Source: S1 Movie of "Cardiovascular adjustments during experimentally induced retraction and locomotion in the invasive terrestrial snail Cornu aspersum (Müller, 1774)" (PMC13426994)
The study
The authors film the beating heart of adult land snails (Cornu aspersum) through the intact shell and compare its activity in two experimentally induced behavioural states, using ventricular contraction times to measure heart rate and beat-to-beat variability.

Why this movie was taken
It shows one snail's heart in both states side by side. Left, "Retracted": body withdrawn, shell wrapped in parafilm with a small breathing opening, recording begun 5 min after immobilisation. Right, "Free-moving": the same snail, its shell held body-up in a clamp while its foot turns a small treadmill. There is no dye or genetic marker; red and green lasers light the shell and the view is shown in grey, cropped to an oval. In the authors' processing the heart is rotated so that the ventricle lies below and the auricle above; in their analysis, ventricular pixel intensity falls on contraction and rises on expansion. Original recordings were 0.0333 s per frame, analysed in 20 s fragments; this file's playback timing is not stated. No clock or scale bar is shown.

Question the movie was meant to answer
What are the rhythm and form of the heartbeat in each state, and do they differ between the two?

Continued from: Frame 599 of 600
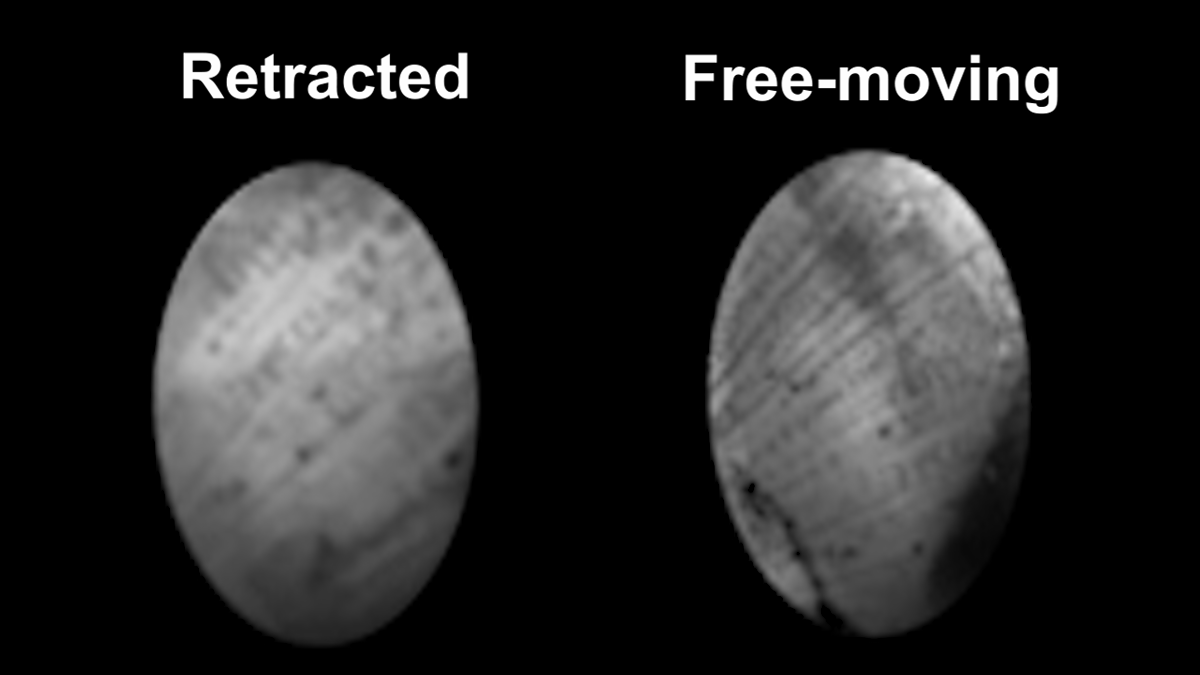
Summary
The snail's auricle receives hemolymph from the lung and passes it to the muscular ventricle, which drives it into the aorta. In the retracted state, the ventricle contracts slowly: it dims over roughly 40 frames as the auricle fills and the chamber junction advances (frames 35–78). The auricle then empties abruptly, within about 5–10 frames, and the ventricle brightens and expands. These fast strokes are centred near frames 28, 86, 146, 231, 390, 446, 503 and 559, giving intervals of about 58, 60, 85, 159, 56, 57 and 56 frames. In the longest cycle the heart stays in one filled pause from about frame 238 to 344, roughly 3.5 s at the original interval, with no beat. In the free-moving state, the ventricle shows the same order: its flank dims slowly while the auricle fills toward mid-heart, then brightens fast as the mid-heart patch collapses. These strokes come every 38–49 frames without a pause. The retracted pauses fit delayed pacemaker firing, perhaps under nervous inhibition, but neither was measured.

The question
Largely, for this animal: the rhythm differs and the basic form does not. At the original interval, the retracted heart runs at about 30–32 beats/min in its short cycles, but only about 24 on average because of two long pauses. The free-moving heart runs at about 43 beats/min (37–47), with slightly longer cycles of 45–49 frames between about frames 174 and 315. Filling takes about 0.2 s in both states. The main part of ejection takes about 0.9 s in the retracted heart's short cycles but 0.6 s in the free-moving heart, and the retracted ventricle stays contracted longer (14–18 against about 10 frames). The retracted heart is therefore slower even between pauses. Brightness in two different views only approximates chamber volume. In the companion movie, a second snail's retracted heart is also slow and irregular, with incomplete systoles, and becomes regular when free-moving. Two clips cannot establish a general effect.

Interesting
1. The retracted heart pauses filled, and the long cycles (85 and 159 frames) are not whole multiples of 56–60. This suggests a delayed or reset pacemaker rather than simply dropped beats. Spontaneous arrest and restart also occurs in mussel hearts (PMC5155536). Confidence is moderate, with only two long cycles. Recording the cardiac nerve and heart muscle potential, or blocking cholinergic receptors, would test it.

2. Before the longest pause the auricle may empty less completely: its end stays lighter and the ventricle brightens less after the stroke near 231 than after those near 86 and 146. Poor filling is unlikely to explain every pause, though. The 85-frame cycle followed a full emptying, and the stroke near 28 also left the auricle light but was followed by a normal cycle. Confidence is low, as tilt could look similar. Changing filling pressure in isolated hearts would test it.

3. The beat after the longest pause reaches less far: its junction stops short of every other beat (about 375–388), and the next beat is among the furthest-reaching. Long filling thus does not seem to strengthen ejection, perhaps because inhibition outlasts the pause or the ventricle was underfilled. Confidence is moderate for the smaller excursion, low for its cause. Aortic flow measurements alongside imaging would test it.

